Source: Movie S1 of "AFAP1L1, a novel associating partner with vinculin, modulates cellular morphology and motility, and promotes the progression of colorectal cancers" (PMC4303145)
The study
The authors study AFAP1L1, a member of a family of actin filament-associated proteins, in human colorectal cancer. They use patient tissue, mouse xenografts and cultured cancer cell lines, including RKO cells engineered to make AFAP1L1.

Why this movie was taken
It shows the parental, unmodified RKO cells (human colorectal cancer line, chosen as an AFAP1L1-negative line), one of a set of four movies; the others show RKO cells carrying a LacZ control gene, a bulk population transduced with AFAP1L1, and a stable AFAP1L1 clone. Cells were seeded on a flat, fibronectin-coated surface (10 µg/mL) in 24-well plates, left for 9 h, then imaged every 4 min for 6 h (90 frames). Single greyscale transmitted-light view; no fluorescent marker is described. No clock or scale bar is seen in the supplied frames, and the scale is not stated. In the paper's analysis, cells in random fields were tracked by hand, leaving out mitotic cells.

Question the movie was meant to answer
What shapes do the unmodified cells have on a flat surface, and how, if at all, do they move over the hours?

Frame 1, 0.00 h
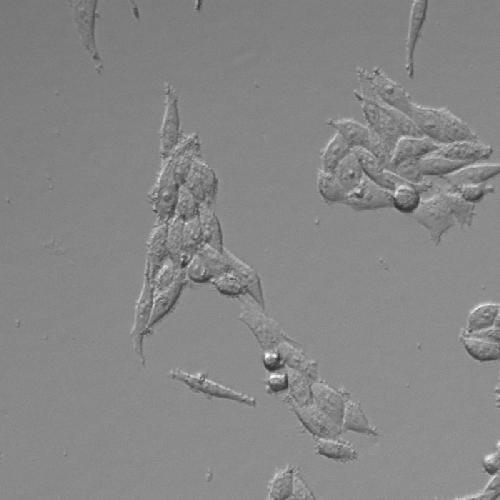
These RKO cells are attached to fibronectin and already polarised, nine hours after seeding, in a mix of compact islands and isolated spindles. A cell on this surface normally grips fibronectin through integrins, pushes its edge out by actin polymerisation and pulls its rear in by myosin contraction; shape and travel depend on how these are balanced. AFAP-family proteins bind and organise actin filaments, so this AFAP1L1-negative parent supplies the baseline for the engineered lines.

Most cells are elongated or polygonal, with tapered ends and small ruffles or spikes at their free margins. Lone cells are slender and bipolar, while those in islands pack closely and partly overlap, with distinct cell outlines rather than a smooth epithelial sheet. That fits a poorly differentiated carcinoma line; RKO is reported elsewhere to have little E-cadherin, though junctions cannot be judged here. At the lower edge of the right-hand island, a very flat cell extends a thin, pointed lamella, suggesting strong local adhesion.

Beside it, a smooth sphere crossed by a band is probably a mitotic cell, perhaps in metaphase. The two compact, highly refractile bodies beside the lower chain could be recent daughters or dying cells. One frame cannot show whether the spread cells are migrating.

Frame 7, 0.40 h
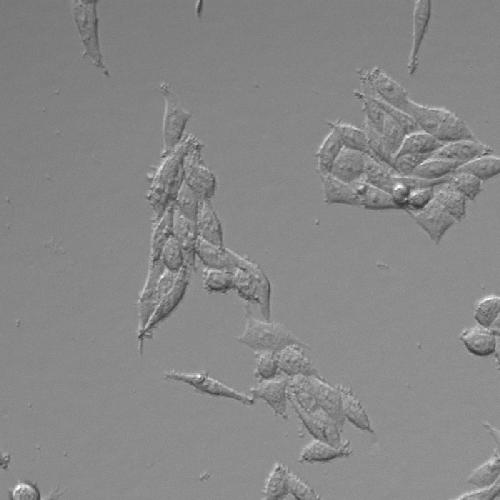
The RKO cells are cycling and remodelling their edges, with little net travel in these 24 minutes. The banded sphere in the right-hand island was indeed mitotic: by about 0.13 h it has split into two small, rounded daughters, still side by side. A dividing cell rounds up by stiffening its actin cortex and reducing its adhesions.

The two refractile bodies beside the lower chain flatten within about 8 minutes, favouring recent daughters over dying cells. The lower one then becomes angular and puts out pointed protrusions, while the upper stays more compact. Such respreading probably combines cortical relaxation, renewed integrin grip and actin-driven edge growth.

The flat cell linking chain and upper island changes from a lengthwise strip to a broad, transverse shape, and nearby rounded cells show transient, bleb-like projections. The islands hold their places and the lone spindle shifts only slightly, so these cells are changing shape faster than they migrate.

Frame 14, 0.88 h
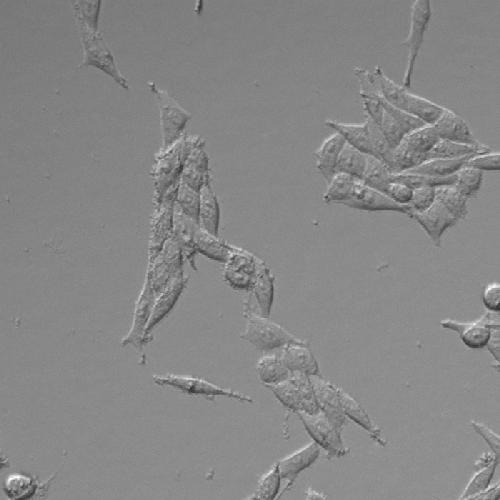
The RKO cells are now moving their margins and exchanging contacts, while the larger islands mostly hold their places. The spindle above the right-hand island lengthens its process until it touches the island's top, and the cell entering from the upper left advances its tip toward the left island. At the foot of the lower chain, a cell swings round and elongates to bridge to the pair below. The angular cell withdraws its points, leaving a beaded trail, probably retraction fibres still stuck to fibronectin, and the lone spindle loses contact with it.

In the arm between islands, one cell pushes out a stalked, knob-ended protrusion at 0.47 h and withdraws it within minutes, a speed that suits contractile blebbing. It and its rounded neighbour then merge into one rough, compact profile; overlap seems likeliest, but engulfment or early death cannot be excluded. The dividing cell's daughters have flattened into the right-hand island.

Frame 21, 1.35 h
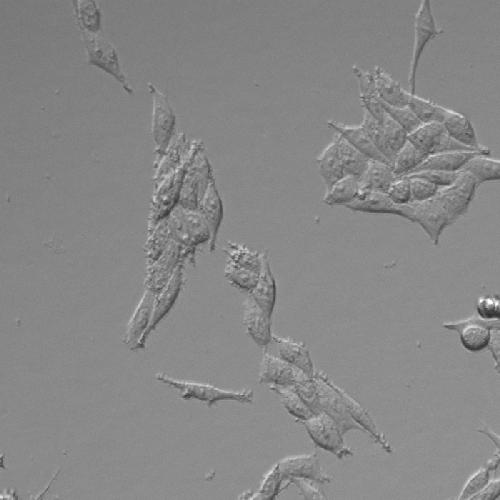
The RKO cells are pulling on one another hard enough to break the link between the left island and the lower chain. The bridging cell stays stretched until 1.21 h; by 1.28 h it has let go and sprung back into the island as a compact body. Release within about four minutes after a long hold suggests actomyosin tension overcoming a weak contact, though the contact's molecules are not visible. The rough arm cell it left stays attached and keeps a spiky, blebbing margin, making early death less likely.

The flat cell below lengthens again along the chain axis. At the chain's foot, the other bridge releases by about 1.08 h and its cell draws back and broadens. At the right edge, a rounded cell becomes two refractile lobes, probably dividing, while its smooth round neighbour stays undivided. The right island flattens and broadens along its lower margin without leaving, and the lone spindle bends and sprouts side projections with little travel.

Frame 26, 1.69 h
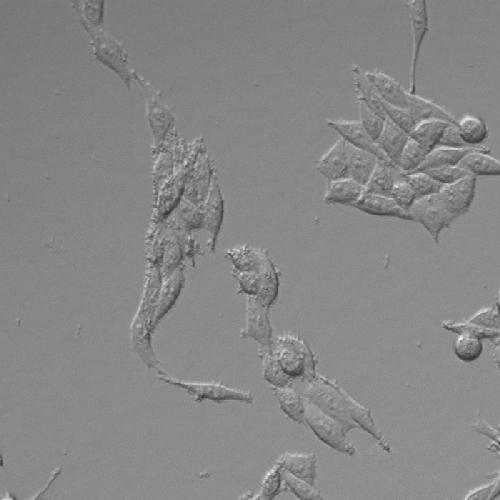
The RKO cells are rebuilding links by extending processes, so the groups gain contacts while their bodies stay largely in place. From the left island's foot, a cell sends out a thin process that reaches the lone spindle by about 1.55 h, then broadens along it as the cell elongates. This order suggests actin-driven extension, then filling of the process as the cell body follows. At the island's top, the tip cell likewise joins the cell coming from the upper left by about 1.62 h.

Contraction continues in the lower chain: by 1.42 h one cell has drawn into a compact body on or against its flat neighbour and stays there. Overlap seems likelier than engulfment, but this view cannot separate them.

A cell at the right island's outer corner rounds from about 1.55 h into a smooth sphere, probably entering mitosis. At the right edge, the two lobes lose refractility and flatten, supporting the earlier reading of division; their round neighbour remains undivided.

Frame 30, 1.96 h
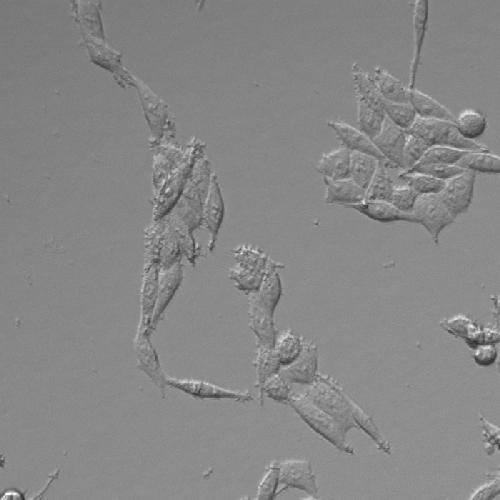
Mitosis and cell-cell contact changes are reshaping the groups, still with little net travel. At the right edge, the long-rounded cell stays one sphere through 1.82 h; by 1.89 h a smaller sphere and a second refractile body replace it. Division is likely, with the spindle and contractile ring splitting the cell within minutes, though overlap with irregular neighbours hides the second daughter. The sphere at the right island's corner remains undivided, and a faint line across it at 1.89 h may be a metaphase plate.

In the lower chain, the compact body now lies beside its flat neighbour with its own outline, so overlap, not engulfment, explains the earlier picture. At the chain's top, the merged profile likewise resolves into a rough, compact cell and a smooth, elongated one. The rough cell nearly or briefly touches the left island at 1.75 h, then separates, so not every contact holds. By contrast, the spindle keeps its link to the left island's foot, and the upper-left link thickens, suggesting sustained spreading along established contacts.

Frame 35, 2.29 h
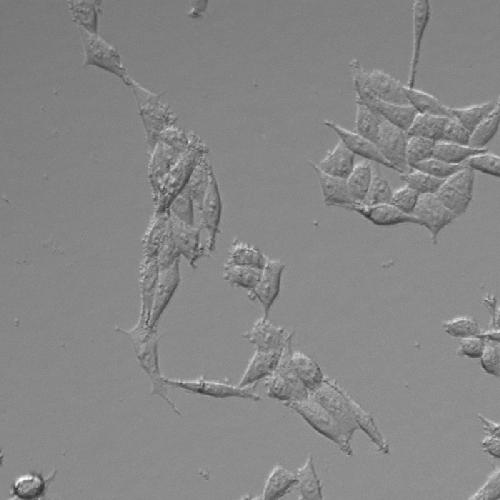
The RKO cells complete another division and rebuild a bridge between groups, again by reaching rather than travelling. The sphere at the right island's corner becomes two by 2.02 h, supporting the metaphase reading. Its daughters stay round until about 2.16 h, then flatten and elongate into the island by 2.22 h, probably as the cortex relaxes and integrin adhesions reform. At the right edge, two bodies flatten where the divided sphere lay, strengthening that case too.

In the lower chain, a flank cell extends a pointed process that meets the lone spindle by about 2.22 h, so the spindle again joins the two groups. Higher up, the cells draw apart from 2.02 h until only a thin neck connects them at 2.09 h; it holds through 2.29 h, suggesting contraction on both sides of a persistent contact. The rough cell above now resolves into two compact cells. Without a clear rounded stage, prior overlap is as plausible as division. The compact cell beside its flat neighbour begins flattening by 2.29 h.

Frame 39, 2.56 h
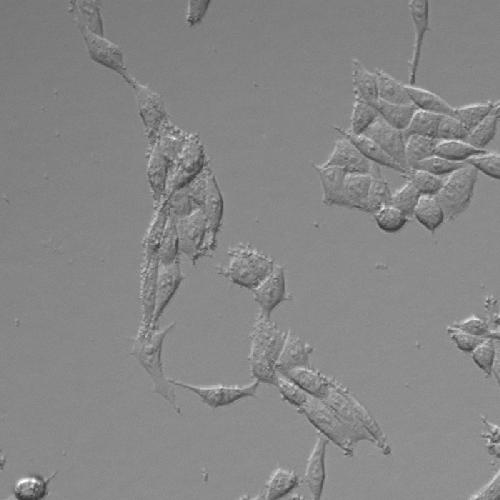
Two RKO cells on the right island's lower margin are probably entering mitosis, while neighbouring groups gain another contact without much travel. The elongated margin cell pulls in its ends to an oval by 2.49 h and is a sphere by 2.56 h; the pointed cell beside it rounds over the same few minutes, its tip still tethered to the surface. Rounding this fast fits a stiffening actomyosin cortex and loosening adhesions, though no division is visible yet.

Below the lower chain, a spindle extends its tip and reaches the chain's underside by about 2.49 h, while the lone spindle keeps both links and thickens at its middle. At the chain's top, two profiles merge into one elongated, rough-surfaced body by 2.49 h as a neighbour emerges as a wedge and then broadens. Above the persistent neck, the two compact cells become one broad profile by 2.56 h. Renewed overlap seems likeliest for both, though a single reshaping cell cannot be excluded for the upper pair.

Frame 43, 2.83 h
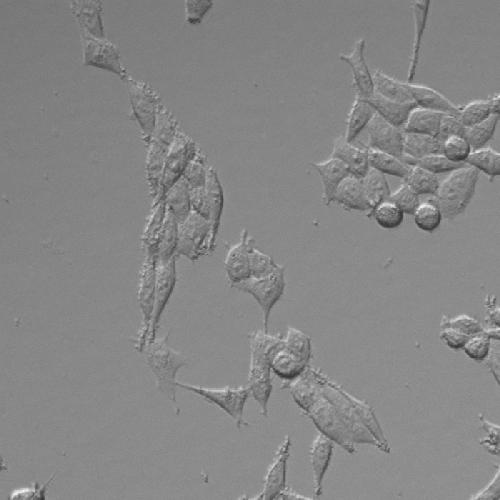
Mitotic entry is spreading through the right-hand RKO island, but none of its rounded cells has visibly divided. The tethered margin cell draws in its point by about 2.76 h, joining its neighbour as a sphere, which supports loosening adhesions and cortical tension. A slender cell inside the island also rounds from about 2.63 h, so rounding is not limited to cells with a free edge.

In the lower chain, an elongated cell still stretched at 2.70 h is compact and round by 2.76 h, then its upright neighbour curves around it. Mitotic rounding or contraction after lost adhesion could explain this; overlap or early engulfment cannot be separated here.

At the island's upper corner, a cell stretches outward and forks at its tip, probably by actin-driven protrusion, while its rear stays attached. Two outlines reappear above the thinning neck, favouring earlier overlap. The lone spindle keeps its links but grows a third process, and the spindle below the chain pulls in its far end.

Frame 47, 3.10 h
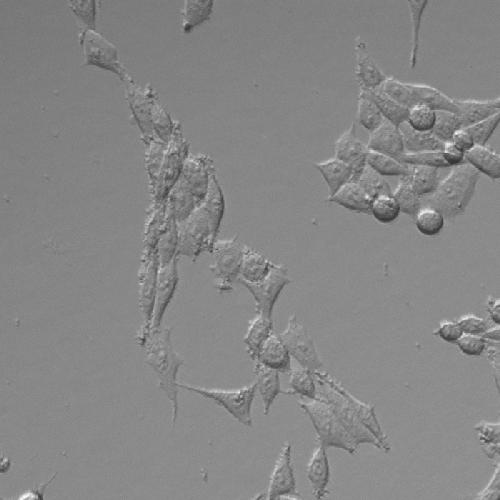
Two mitotic stages now run side by side in the right-hand island. The inner cell that rounded at about 2.63 h stays a single sphere through 3.03 h and is two smaller spheres by 3.10 h, confirming mitosis; the spindle and contractile ring act within minutes after a much longer rounded phase. A cell nearby draws in from about 2.90 h and is a sphere by 3.03 h, probably entering mitosis, while the two margin spheres remain undivided.

The left island and lower chain reconnect: the cell above the neck spreads outward, touches the lower end of the island's inner flank by 2.90 to 2.97 h, then broadens with ruffled edges, as actin-driven spreading would produce. The neck below thickens by 3.10 h. In the lower chain, the curved neighbour uncurls and flattens away from the compact cell, which keeps its own outline, making engulfment unlikely. It has not divided, so mitosis there remains unproven.

Other reaches fail: the forked tip shortens, and the spindle above the island loses contact.

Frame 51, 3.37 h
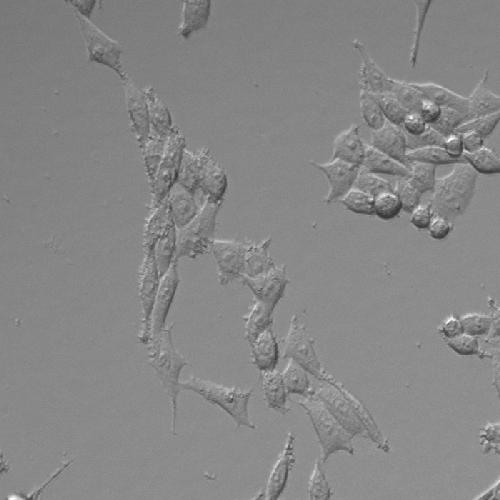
Two more mitoses finish in the right-hand RKO island. The outer margin sphere shows a faint band at 3.24 h, probably a metaphase plate, and is two bodies by 3.30 h. The upper sphere, round since about 3.03 h, stays single through 3.30 h and is two by 3.37 h. The other margin sphere, round since about 2.56 h, remains undivided, so time in the rounded state varies; chromosome attachment probably takes longer in some cells. Of the earlier inner daughters, one is losing refractility and flattening while its sister stays round, so respreading is not strictly synchronous.

In the lower chain, the compact cell elongates into an oval without dividing, favouring transient contraction over the mitosis considered earlier. On the left island's flank, a long curved cell pulls in by 3.24 h to a compact body near its upper end, probably by losing its lower attachment under actomyosin tension. The reformed link to the left island holds and the neck below broadens, still with little net travel.

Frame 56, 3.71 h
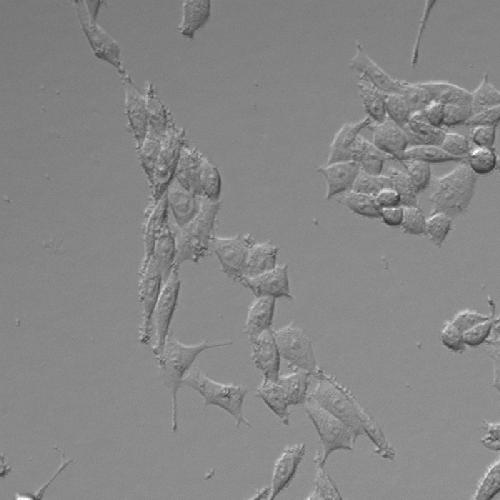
The last held-up mitosis on the right island's lower margin finishes. The sphere, round since about 2.56 h, becomes two by 3.44 h, so roughly 50 minutes of rounding ended in division rather than lasting arrest. Its daughters are still compact and refractile at 3.71 h, while the neighbouring pair, divided by 3.30 h, has flattened; the outer daughter puts out a point onto free surface by 3.57 h. This fits cortical relaxation and renewed adhesion. Meanwhile an elongated cell at the island's outer side rounds between 3.51 and 3.57 h and stays a sphere, probably entering mitosis.

The cell at the left island's foot grows a thin process from about 3.51 h into open space, probably by actin-driven extension, without reaching a partner. In the lower chain, a flat cell withdraws its pointed edge and broadens, while two cells below pack together, then spread again with pointed ends. The groups stay in place, though the lone spindle no longer visibly touches the lower chain.

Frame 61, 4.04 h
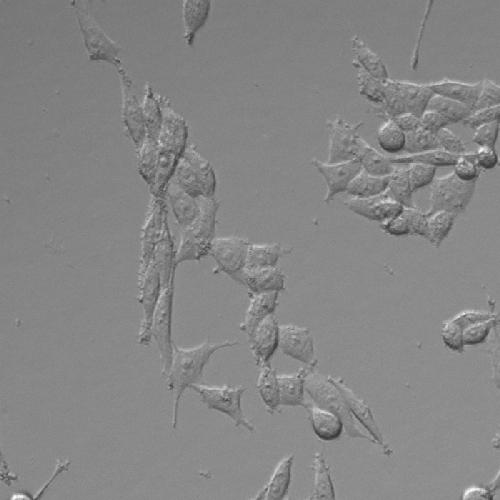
Mitosis remains the main source of shape change in these RKO cells, and it now also appears in the lower chain. The sphere at the right island's outer side, round since about 3.57 h, stays single through 3.91 h and is two by 3.98 h; its daughters separate by 4.04 h. That confirms mitosis, with roughly 25 minutes of rounding before a quick split.

Inside the same island, a polygonal cell narrows while a thin thread still ties it to its neighbour at 3.91 h, then becomes a sphere by 4.04 h. A pointed flat cell at the chain's foot does likewise between 3.91 and 4.04 h, withdrawing the tip facing the spindle below. Both are probably entering mitosis, their cortex stiffening as adhesions loosen, though neither has divided. Gaps open around the island cell, so rounding loosens the group locally.

The lower-margin daughters flatten and rejoin the island. In the chain, a cell reaches toward the star-shaped cells by 3.91 h, then draws back upright, without lasting contact or net travel.

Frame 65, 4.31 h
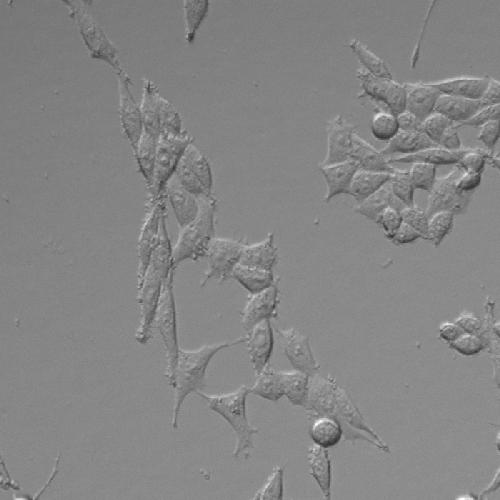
The RKO chain forms new bridges to the two star-shaped cells while two probable mitoses wait to divide. The upper star cell's long process and the lower one's raised corner both reach the chain by about 4.25 h and still touch at 4.31 h. The chain's end cell spreads to meet the lower one, so both sides probably contribute actin-driven protrusion. Spikes also appear along the chain's upper cells.

The island sphere and the one at the chain's foot stay round and undivided. Roughly 16 minutes is within the delays seen before earlier divisions, so this does not suggest arrest. The spindle below shifts bodily toward the foot sphere and meets it by about 4.18 h, a modest displacement beyond simple reaching.

The newest island daughters, apart at 4.04 h, draw together by 4.18 h; one then flattens into the island ahead of its sister, again showing unequal respreading. At the right edge, a small cluster resolves into three compact cells by 4.31 h; contraction of overlapping cells is likelier than division.

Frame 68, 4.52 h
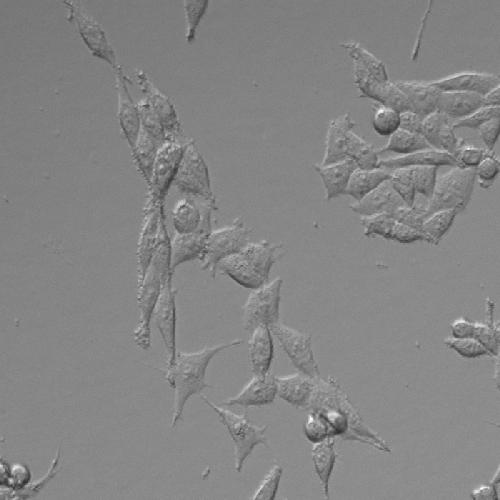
The cell at the foot of the lower chain completes mitosis while both new bridges to the star-shaped cells fail. It stays a single sphere through 4.45 h and is two refractile bodies by 4.52 h, confirming division after nearly half an hour of rounding. The right island's sphere, rounded for about as long, has not divided. An elongated cell low in the left island draws in by 4.45 h and is round by 4.52 h, probably entering mitosis, though contraction alone remains possible.

The lower star cell loses its raised corner by 4.45 h and shifts its body away from the chain by about a quarter of its original spindle length, while the chain's end cell keeps a point directed toward it. The upper star's process still touches at 4.45 h but has pulled short by 4.52 h. Such brief contacts suggest weak adhesion overcome by actomyosin tension.

Near the left edge, a rounded cell is covered in bumps at 4.45 h, and two refractile bodies lie there by 4.52 h. A blebbing division or early apoptosis could look alike at this stage. On the right island's lower margin, compact cells flatten.

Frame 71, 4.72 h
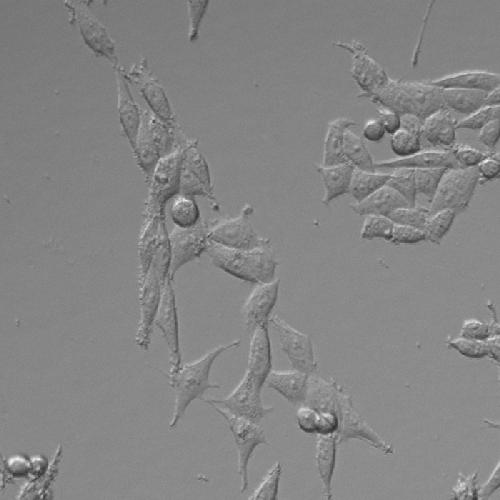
The RKO cells finish another division as two more round up, and the lower chain rebuilds a bridge to the lower star-shaped cell. The right island's sphere, round since about 4.04 h, is two daughters by 4.58 h, so its half-hour wait was not arrest. Beside them, a neighbour still polygonal at 4.58 h is nearly spherical by 4.65 h, probably entering mitosis. The rounded cell low in the left island becomes a smooth, refractile sphere by 4.72 h, strengthening the mitotic reading there, though it has not divided.

The chain's end cell separates from its flank neighbour by 4.58 h, then spreads downward and meets the lower star cell by 4.65 h, broadening against it by 4.72 h. Losing one contact probably freed it to extend by actin-driven protrusion elsewhere, so contacts are exchanged with little net travel of the groups. The daughters at the chain's foot have rough, bleb-like surfaces at 4.58 h, then smooth out but stay round and paired, perhaps as cortical tension evens out after cytokinesis.

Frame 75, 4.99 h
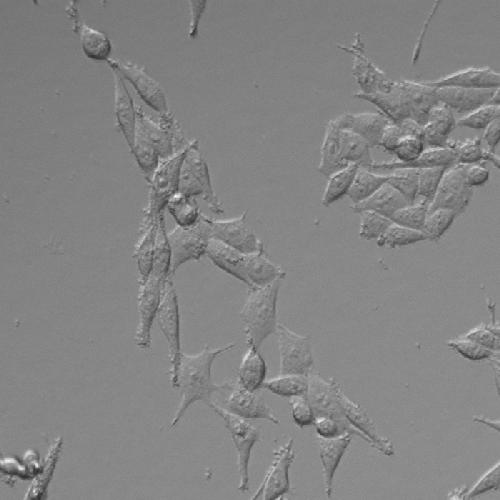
The RKO cells finish another mitosis while earlier daughters respread at different rates. The sphere low in the left island shows a band at 4.92 h, probably a metaphase plate, and is two refractile bodies by 4.99 h, after nearly half an hour of rounding. This confirms division rather than contraction alone. In the right island, one new daughter spreads into the gap beside it by 4.79 h and flattens against its neighbours, while its sister stays compact. The sphere next to them stays single through 4.92 h; its creased outline at 4.99 h could be early cleavage or overlap.

The daughters at the lower chain's foot separate from about 4.85 h and lose some refractility. Higher in the chain, an elongated cell draws into a compact oval hanging from a narrow neck as the cell above broadens, suggesting contraction with a contact retained. The cell above the left island also rounds by 4.99 h, still tethered at both ends; early mitosis is possible but unproven. The groups hold their places.

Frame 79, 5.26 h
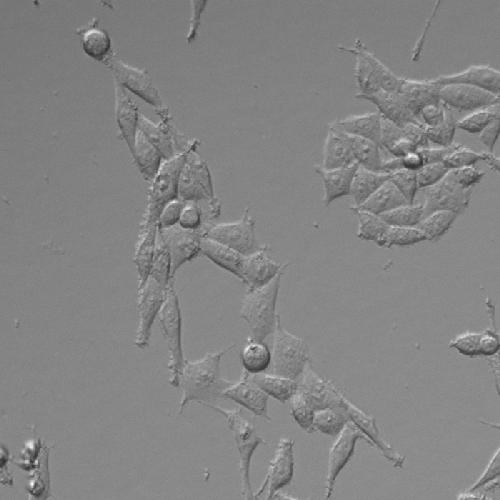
Mitotic rounding now reaches both ends of the left-hand RKO groups as another division finishes in the right island. The oval hanging from the lower chain's neck shortens steadily into a smooth sphere by 5.26 h, so the earlier reading of contraction alone now looks less likely than mitotic entry. As it draws up toward its remaining attachment, the upper star cell spreads a broad lamella that meets the chain's end cell below the sphere, while a gap opens between that end cell and the lower star; actin-driven spreading probably fills the space. The tethered cell above the left island also becomes a sphere, its upper tether shortening, which strengthens the case for mitosis there. Neither has divided.

The creased sphere in the right island is two refractile bodies by 5.06 h, favouring early cleavage over overlap. By 5.26 h one remains compact while the other is flatter. The daughters low in the left island shift side by side and lose refractility, and those at the chain's foot flatten further, consistent with cortical relaxation and renewed adhesion. Near the left edge, a refractile body turns lumpy, favouring cell death there. The groups still show little net travel.

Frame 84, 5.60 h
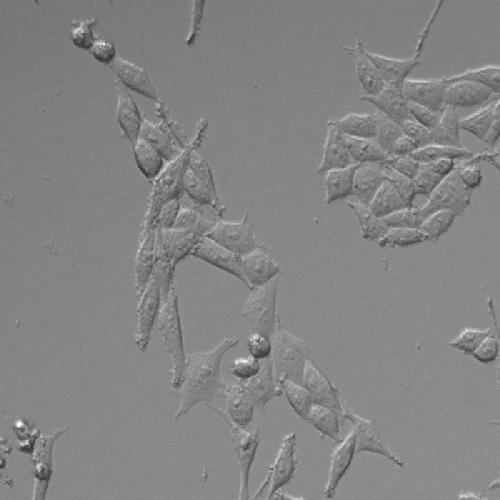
Both RKO cells rounded at the ends of the left-hand groups divide, confirming mitosis rather than simple contraction. Each stays a single sphere through 5.46 h. By 5.53 h the upper one is already two bodies, while the one on the lower chain is still elongated, pinched and bleb-covered; by 5.60 h it too is two. Blebbing during the split suggests that cleavage-ring contraction raised cortical pressure. The daughters stay refractile, whereas the older pair in the left island and the pair from the right island's 5.06 h division flatten, probably as adhesions reform.

Beneath the dividing chain cell, the flank cell lets go of the cells toward the chain's foot by about 5.46 h and broadens over the chain's end cell, which swings onto the lower star cell by 5.53 h, another exchange of contacts. The spindle above the right island regains contact as the island's corner cell extends to meet it. A small cell at that island's outer edge is compact and rough; it is probably the daughter of the 3.98 h division that never fully respread, so fresh mitotic entry is unlikely. The islands hold their places.

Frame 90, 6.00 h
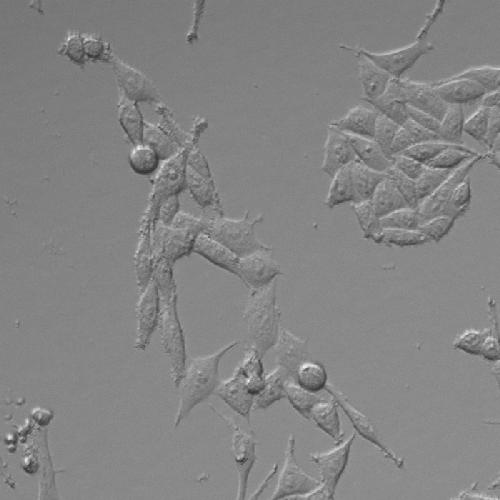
The RKO cells end the recording still cycling: two flat cells in the left-hand groups round up as the last daughters respread. A flank cell of the left island is a sphere by 5.80 h, and one in the lower chain goes from elongated to oval to sphere between 5.73 and 5.93 h. Both are probably entering mitosis, though neither divides before the end. The chain daughters stay round through 5.80 h, then become rough and irregular and lose refractility, while the upper pair grows spiky margins, consistent with renewed adhesion.

The small cell at the right island's outer edge loses refractility without dividing, as a late-respreading daughter would. That island's upper-corner cell stretches into a long arc, keeping contact with the spindle. In the chain, the flank cell touches the foot cells again by 5.66 h, while two cells at the foot separate. Near the left edge, the lumpy bodies have broken into scattered small refractile spheres, suggesting a fragmenting, dying cell.

Over six hours, these AFAP1L1-negative cells stay mostly spindle-shaped or polygonal, and the groups change shape, contacts and number far more than position. The former lone spindle is an exception: as the lower star cell, it ends about one spindle length from where it began.

